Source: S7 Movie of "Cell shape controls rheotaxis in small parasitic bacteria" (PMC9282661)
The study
The authors use optical microscopy and a glass flow chamber connected to a syringe pump to film how three distantly related Mycoplasma species (M. pneumoniae, M. mobile and M. penetrans) behave on a glass surface, with and without controlled flow.

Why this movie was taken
It is part of the basic description of M. penetrans (strain GTU-54-6A1). The cells are suspended in SP4 medium with 0.5% methylcellulose, which raises the viscosity and stands in for the gelatin added to the medium in earlier work, and are observed at 37°C. The caption mentions no applied flow. Single panel, greyscale, no fluorescent marker; the images appear to be phase contrast, the method used for this species elsewhere in the paper. The field is 120 × 90 µm (about 0.15 µm per pixel). The file has 120 frames; the printed clock runs from 00:00 to 00:59, apparently min:s, so about 0.5 s per frame.

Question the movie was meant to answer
How do M. penetrans cells behave on the glass surface in this viscous medium, and do they change position over time?

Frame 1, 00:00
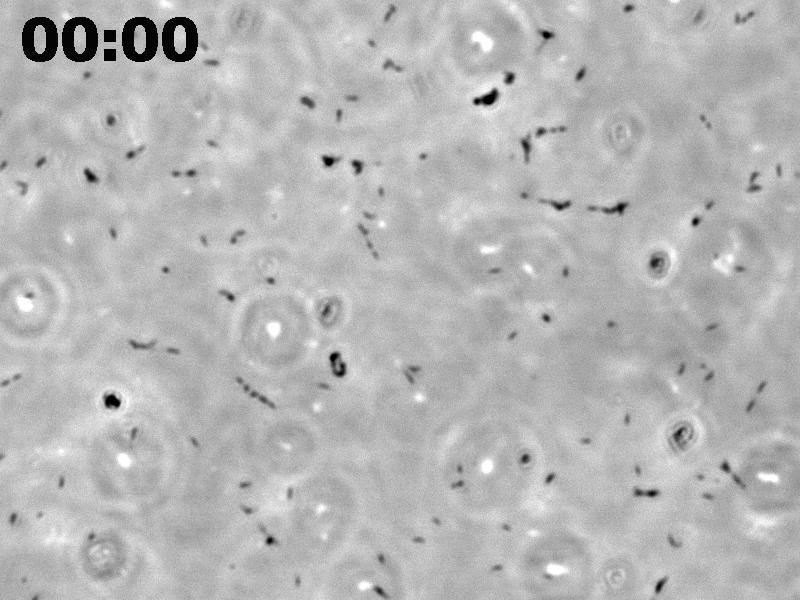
Mycoplasma penetrans is a human urogenital parasite with a tiny, wall-less cell enclosed only by a membrane, so an internal cytoskeleton probably maintains its elongated form. From other work, the cell is polarised: one tapered end carries a terminal structure that sticks to host cells or glass and leads when the cell glides. Gliding needs neither flagella nor pili, and its machinery in this species is poorly understood. For a parasite of mucosal surfaces, holding on while moving would help it spread without being washed away. The viscous methylcellulose medium damps Brownian motion and should keep cells near the glass, so the test is whether attached cells travel along their own axes or merely jiggle, drift or stay put.

At time zero, many cells lie at the glass as single short rods, about 1.5–2 µm long and pointing in varied directions, with no common alignment to suggest flow. Others form pairs and beaded chains, which may be daughters still joined after division or cells stuck end to end, and some make denser clumps. Ringed, blurred bodies are probably cells or aggregates above the focal plane, not yet attached. The terminal structure is not resolved here, and one frame cannot show which cells are gliding.

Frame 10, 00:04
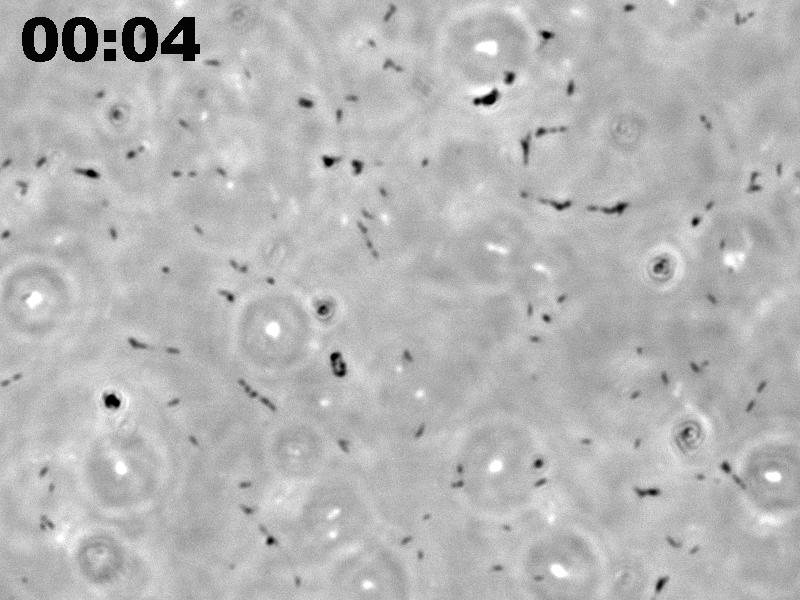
Many single *M. penetrans* cells are gliding, and they do so independently. Over about 4 s, free rods cover paths of roughly 5–12 µm, or about 1–3 µm/s, on different headings, while neighbouring cells, pairs and chains keep their places. Drift would carry neighbours together and Brownian motion would not sustain a heading, so the cells are probably pulling on the glass themselves.

Nearly all the free rods turn clockwise as imaged, long axis turning with the path. Just above the ringed body on the right, one rod closes most of a loop about 3 µm wide; two more circle side by side above centre, and others sweep wider arcs. So many cells on unrelated headings suggest an asymmetric body or uneven grip. One rod does the opposite: it swings counterclockwise around a small, faint companion, so a tether may override the bias.

Another rod stays put, then sets off, so an attached cell can switch from holding to moving. Most chains and clumps barely shift, perhaps because their members pull against each other or are anchored at several points. The leading pole's structure remains unresolved.

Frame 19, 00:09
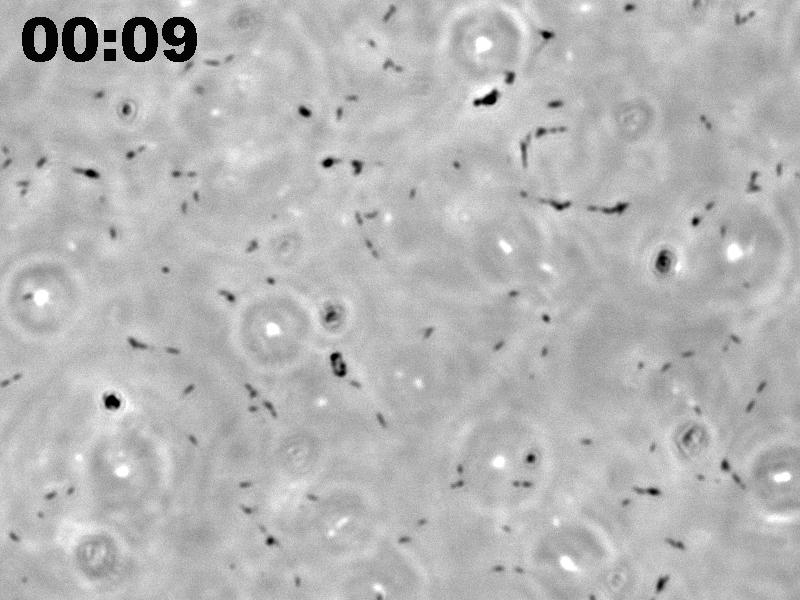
The gliding cells keep bending their paths the same way. In the right half of the field, at least six single rods turn clockwise as imaged, including one that swings from heading down to heading left over about 9 µm, or about 2 µm/s. Near the ringed body there, the looping rod completes another tight circuit about 2–3 µm wide and ends almost where it began, so net displacement understates its gliding. Below centre, one rod turns clockwise almost on the spot, on a circle only about 1.5 µm across, about once every 2 s. It still moves near 2 µm/s, so radius can shrink without loss of speed. Neighbours on different headings share this handedness, which argues against a common attractant or drift and suggests a built-in asymmetry, perhaps a bent body or off-axis pull by the adhesive pole.

Cell contacts do not always block movement. The rod with the small companion stops circling it and carries it about 7 µm, bending counterclockwise. Another rod below centre lengthens and resolves into two cells within about 2 s, either daughters separating or overlapped cells sliding apart. A beaded chain left of centre also breaks into separately oriented cells, so some chain members can pull free. Other cells stay anchored.

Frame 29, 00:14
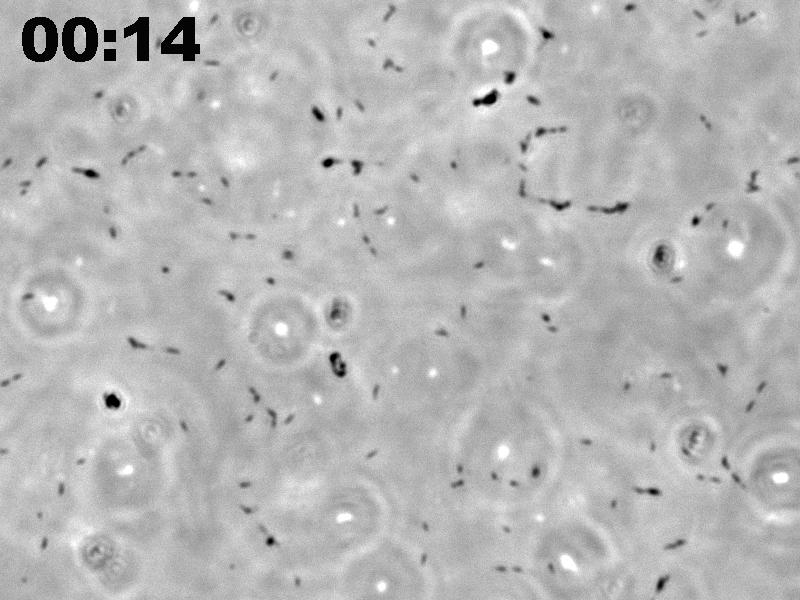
Single cells are still gliding with a persistent clockwise turn. Near the ringed body at right, the circling rod traces another full circle about 3 µm across in roughly 4–5 s, or about 2 µm/s. That circle is wider than expected for a rod of this length pivoting on a stuck pole, so the cell is probably gliding with a steady off-axis bias. Another rod sweeps left, up and then right, covering about 15 µm at roughly 3 µm/s, so turning radius varies between cells.

Curved paths bring cells together. One rod makes a half-turn and ends beside a stationary cell. The rod with the small companion folds with it into a V and keeps moving, so adhesion need not stop gliding. This V-shaped pair turns counterclockwise, from heading up-right, through left, to down, probably because the companion shifts drag or grip to one side. The reverse of joining also occurs: in a close pair below centre, spacing widens from about 1.7 to 3 µm, through either late daughter separation or loosened contact. Many chains and clumps stay anchored.

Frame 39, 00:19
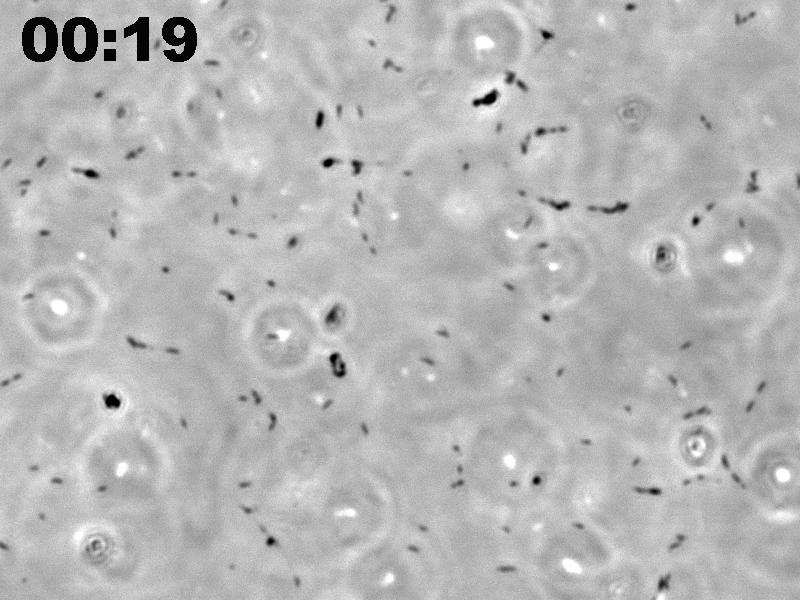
Gliding is now freeing cells from contacts as well as bringing them together. Right of centre, one rod leaves a stationary partner and travels about 7 µm, curving clockwise while the partner stays fixed. Pull by one member against an anchored neighbour could separate late-joined daughters, though simple sticking would look the same. The C-shaped chain also loses cells from its connecting limb, leaving two segments.

The turning bias persists but differs in strength. The circling rod completes another clockwise loop about 2.5 µm across, so its tight radius is probably a stable property of that cell. A rod leaving the dark ringed body sweeps a much wider clockwise arc of about 13 µm, at roughly 2.5 µm/s, while another runs about 7 µm nearly straight. Handedness is therefore a tendency, perhaps set by body bend or adhesion geometry.

The V-shaped pair keeps moving together for about 7 µm, then meets a third rod. Aggregates can evidently grow through such encounters, even while other chains break up.

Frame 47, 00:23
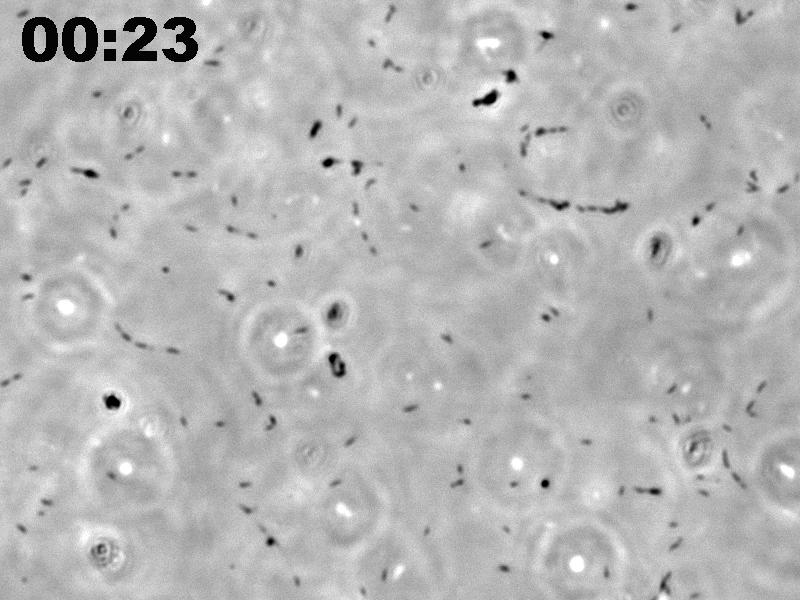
*M. penetrans* contacts are turning over quickly because the cells in them keep gliding. The cluster beside the lower-right ringed body loosens within about 2 s. One member travels roughly 8 µm to the right and ends against a previously separate pair, while another creeps around the body. The earlier suggestion that encounters build aggregates needs softening, since such groups can be transient. Elsewhere, a rod glides about 7 µm and slows beside a stationary cell, so contact may hinder its motor or simply hold it.

A compact chain left of centre opens into a longer line as one end advances a few micrometres, consistent with members pulling against anchored neighbours.

The circling rod completes another clockwise loop, about 3 µm wide in 4 s. Below the ringed body, two rods pass in opposite directions, one turning from down to left and the other from up to right. Both turns are clockwise, which a shared current could not produce, further supporting asymmetric self-propulsion.

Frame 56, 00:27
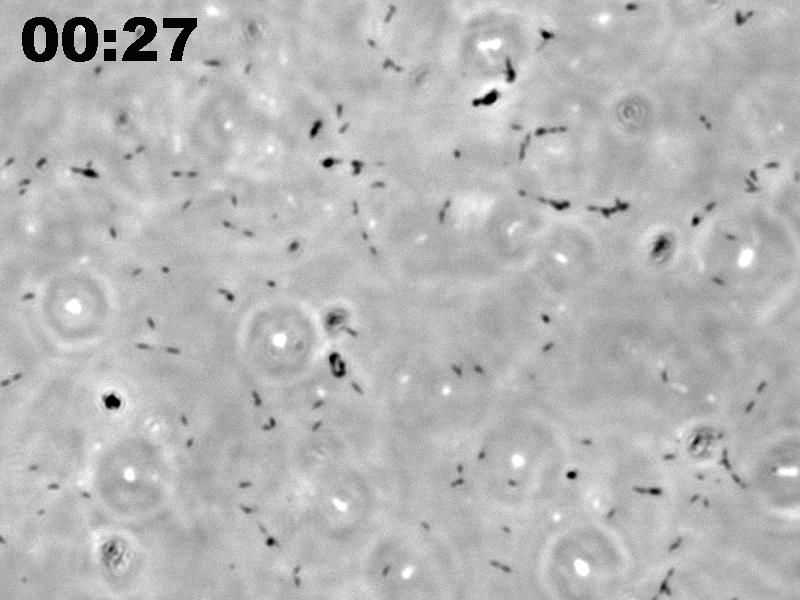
*M. penetrans* keeps gliding with little loss of speed, and out-of-focus bodies act as an internal control: those bright suspended bodies shift only about 1 µm in 4 s, whereas one rod in the right half sweeps a clockwise arc of about 12 µm, near 3 µm/s. Bulk flow or diffusion therefore cannot account for the gliding, and the cells are probably working directly against the glass. Handedness has exceptions even in free cells. Near the lower edge, one rod with no visible companion travels about 14 µm at 3 µm/s, turning counterclockwise from up, through left, to down-left, and reaches a stationary cell.

Right of centre, one member of a close pair glides clockwise around its fixed partner for about 5 µm. The tight circler completes more than one further loop, about 2.5 µm wide. A dense body below and right of centre, ringed and slowly drifting at first but now sharp, sets off at about 00:26. It has probably settled onto the glass and gained a grip.

Beside the lower-right ringed body, several rods converge within a second and then spread again, supporting transient contact. The curved chain at left also sheds cells from one end, while the two at its other end stay anchored.

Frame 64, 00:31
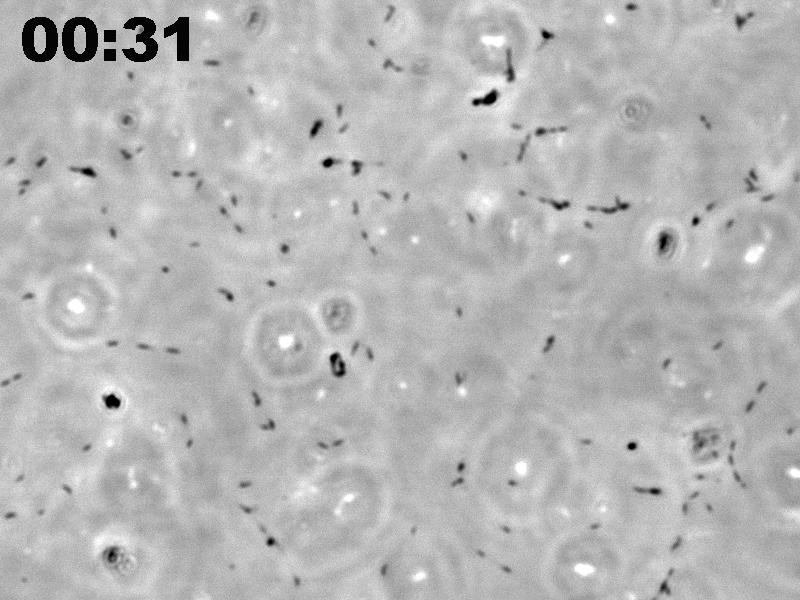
The *M. penetrans* gliding machinery can probably carry compact forms as well as slender rods. The dense, rounded body that set off a few seconds ago travels steadily about 10 µm toward the lower-right ringed body, near 2.5 µm/s and almost straight, and passes a stationary rod without sticking. It may be a rounded or tilted cell, or a small clump carried by one or more gliding members. The suspended bodies again shift only about 1 µm, so bulk drift does not explain it.

Right of centre, the upper member of a spaced pair, fixed in place since the start, closes about 3 µm onto its partner within about a second. Even long holding is therefore reversible, and contact can form again after separation. Near mid-field, two rods come together, then one heads upward about 8–9 µm while the other remains.

The tight circler completes about one more clockwise loop. Another rod above it sweeps about 10 µm, turning clockwise from down-right to down-left. Speed and handedness thus persist halfway through the movie, while contacts remain variable.

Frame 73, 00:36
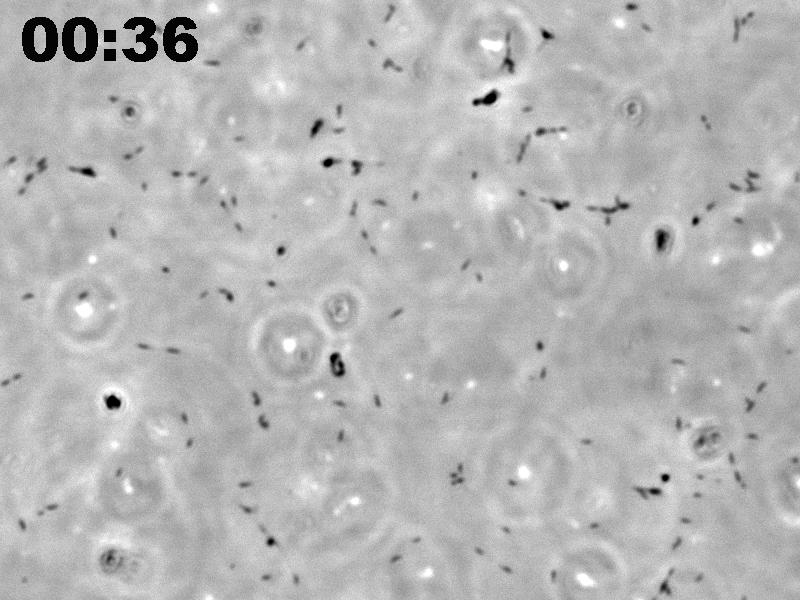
The compact *M. penetrans* body near the lower-right ringed body keeps gliding as one unit and turns the same way as the rods. Over nearly 5 s it travels about 10 µm, near 2.3 µm/s, curving clockwise from rightward to down-left without slowing or coming apart. It shows no separate rod towing it, so a rounded or upright cell, or a tightly bound clump, with the same off-axis propulsion now seems likelier than loosely carried cargo.

Right of centre, a touching pair separates within about 2 s. One member moves down about 3.5 µm while the other makes most of a small clockwise loop, so different paths from two self-propelled cells probably pulled them apart.

The tight circler completes a little over one loop, still about 2.7 µm wide, while the rod above it makes a wider half-turn. Near the left edge, separated cells come together, and farther down a three-cell line loses its end member, so contacts keep turning over.

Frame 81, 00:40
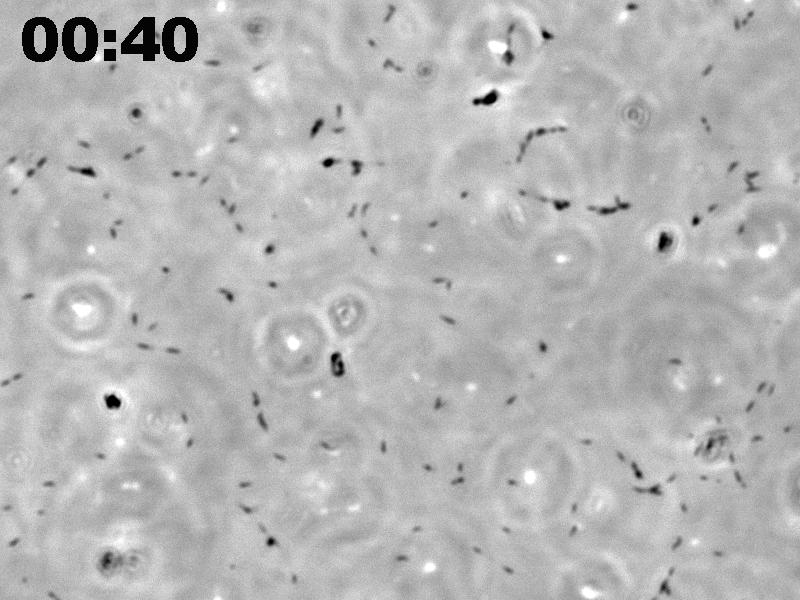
A compact *M. penetrans* body that had been gliding freely slows once it meets the clump near the lower-right ringed body. It covers only about 4 µm net in 4 s, compared with the earlier 2.3 µm/s, crossing the clump and leaving its upper left side, still turning clockwise. By about 00:40 its round outline lengthens into two dense lobes, so it is probably several packed cells beginning to open. The thin rod just ahead is separate: it joined the clump's lower side a few seconds earlier and now leaves from its left end. Another rod arrives from below and, within about 2 s, probably the same rod departs at upper right, so this clump detains some arrivals but not others.

Turning radius now appears to decide which cells disperse. Right of centre, the upper member of the recently separated pair makes a second clockwise loop, about 3 µm wide, and returns near its start, while its former partner curves about 6 µm down-left. Their spacing roughly doubles to 9 µm. The established tight circler also completes another loop in about 4 s, as does a second one above centre that has circled since the start. Motility persists, while the neighbouring chain by the ringed body stays anchored.

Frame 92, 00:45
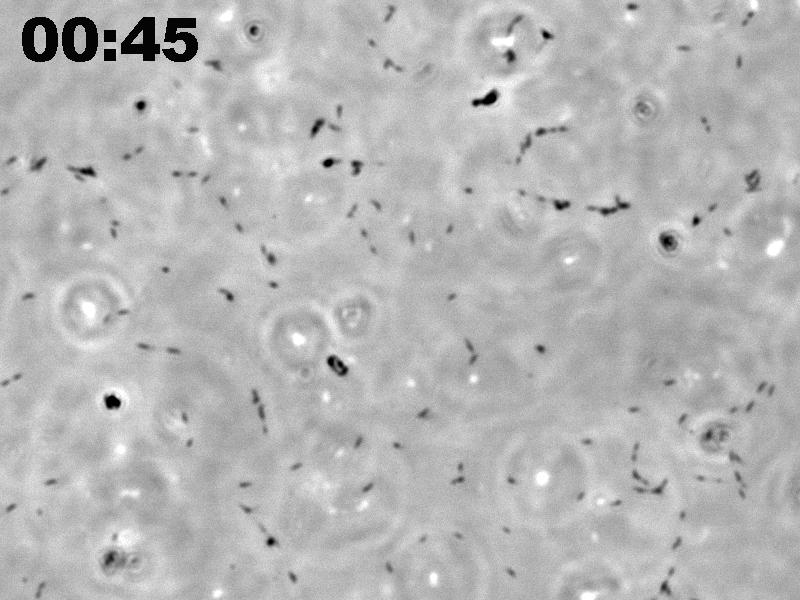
The compact *M. penetrans* body that slowed against the clump by the lower-right ringed body comes apart in place. By about 00:42 it has opened into a thin, upright line of rods still joined to the anchored cells, and it stops travelling. Its density while compact was roughly that of three single rods, which fits several packed cells better than one rounded cell. Probably grip on the clump held some members while others kept pulling. The rod that had left the clump just ahead of it did not come from this body, and glides off about 7 µm, up and then clockwise to the right.

Recruitment continues alongside release. Right of the ringed body, a rod arcs clockwise for about 8 µm and joins the short chain there.

The looping cell right of centre completes a third clockwise circuit, now about 4.5 µm across rather than 3 µm, near 3 µm/s. The tight circler makes roughly one and a half loops, still about 3 µm wide. Handedness is therefore more constant than radius, which may vary with the angle or grip of the adhesive pole.

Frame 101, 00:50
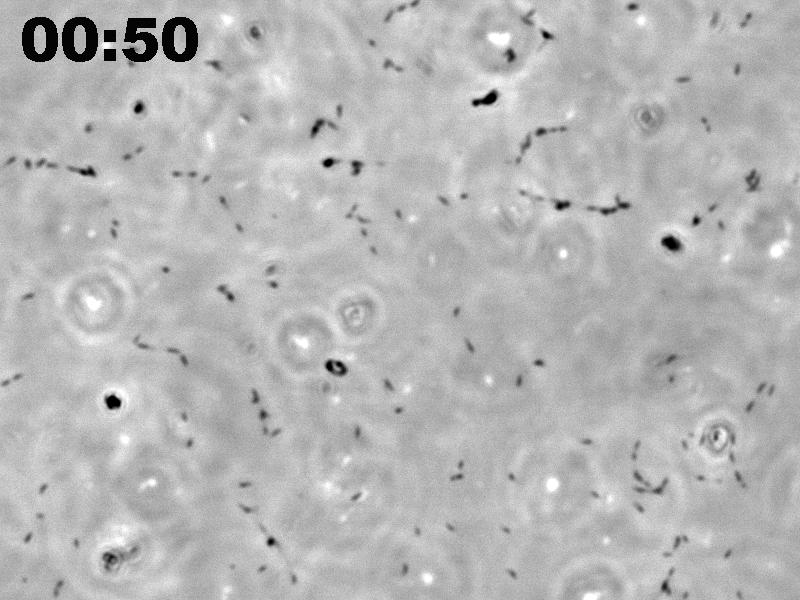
Gliding *M. penetrans* cells are again meeting, and the outcome depends on where they meet. Right of centre, the looping cell completes roughly another clockwise circuit while its original partner comes back. That partner has itself curved clockwise, brushed past a stationary rod without staying, and now returns from the left. The two come within about 2 µm, form a brief V, then continue on separate headings within a second. Curved gliding can thus reunite separated cells, and an encounter need not produce adhesion.

Established groups are more retentive here. At left, one rod arcs about 12 µm clockwise, near 2.5 µm/s, and stops at the end of a short chain. Another glides about 9–10 µm to the lower-right ringed body, slowing among cells already there. Immobile cells probably give newcomers more adhesive contact, though a few examples cannot establish this.

The tight circler completes just over one loop, even as a rod leaving that ringed body enters its orbit. Near the left edge, separate cells and a clump spread into a nearly continuous line, so chains can form by assembly as well as division. The dark ringed body at upper right loses its rings and sharpens, so this suspended aggregate has probably settled toward the glass.

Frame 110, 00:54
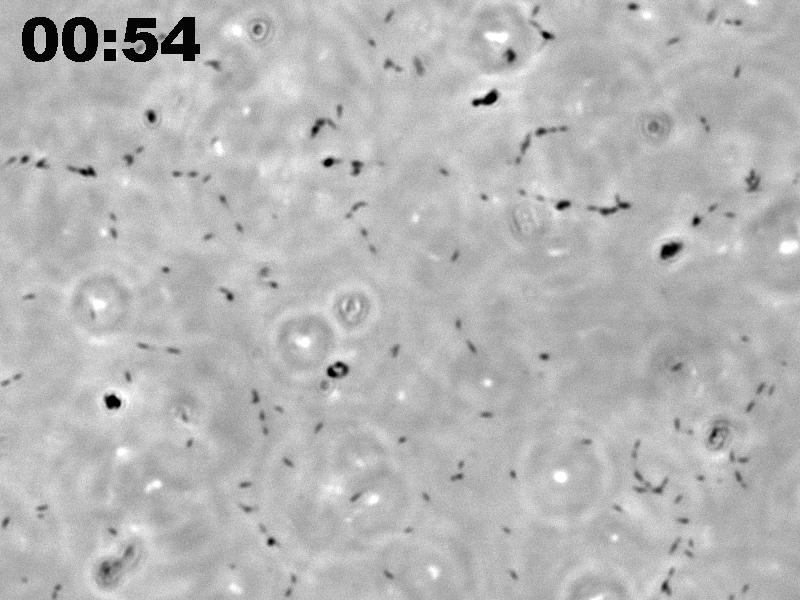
*M. penetrans* cells are separating again, showing how self-propulsion limits crowding on the glass. The rod that entered the tight circler's orbit comes almost into contact, then glides away, curving clockwise for about 12 µm at nearly 3 µm/s. The circler keeps to the same small track, so neither motor is visibly stalled by the encounter. The looping cell right of centre completes almost another clockwise circuit, now nearer 3.5 µm across, while its original partner, after their brief V, leaves down-left again for about 7 µm. The same two cells therefore part a second time in much the same way, one looping and the other arcing wide.

Established groups still act unevenly. One rod lingers on the lower-right ringed body, then curves around its right side and stops against the short chain there; another leaves its left side and descends about 9 µm. This site both gains and loses cells, probably through reversible adhesion.

The nearly continuous line near the left edge has begun to part again, with a gap of about 3 µm opening beside the dense clump, so that assembly is not firmly held.

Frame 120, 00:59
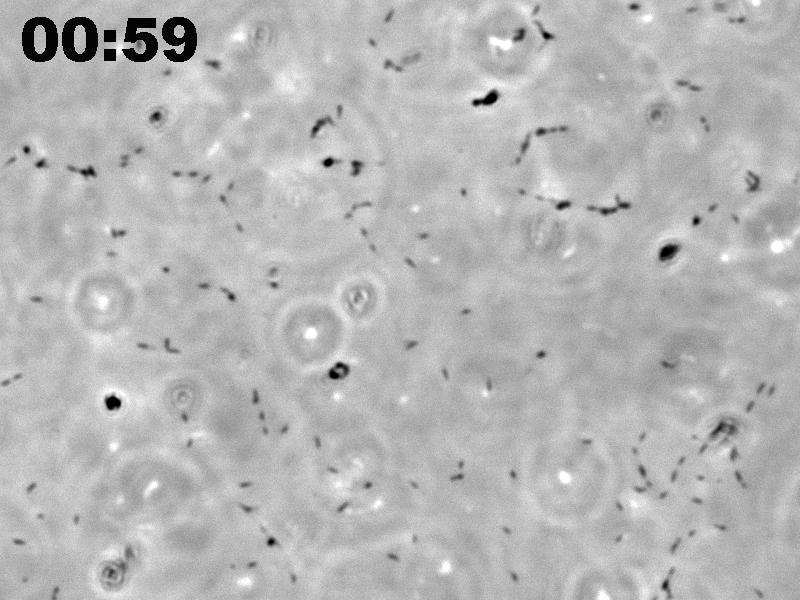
*M. penetrans* cells end the minute still gliding and trading partners at the glass. At left, two rods appear to swap places: one leaves a small group and descends about 11 µm to a stationary cell, while that cell's former neighbour climbs about 9 µm to the group. Their paths pass roughly 2 µm apart without sticking, so adhesion again seems selective or short-lived.

Farther down, a rod sweeps about 14 µm clockwise, near 2.8 µm/s, and stops against a stationary pair. Another makes a clockwise half-turn beside a second pair, and the tight circler is still on its track. Neither speed nor handedness has visibly faded. Most suspended bodies shift only about 0.5–1.5 µm, too little to explain these opposed paths.

Beside the lower-right ringed body, the crowded corner opens and spaced rods line up between chain and body, while chains elsewhere remain fixed. So the cells do change position, probably by a substrate-gripping motor with off-axis pull. The movie cannot identify that motor, or show whether stationary cells are stalled or firmly anchored.

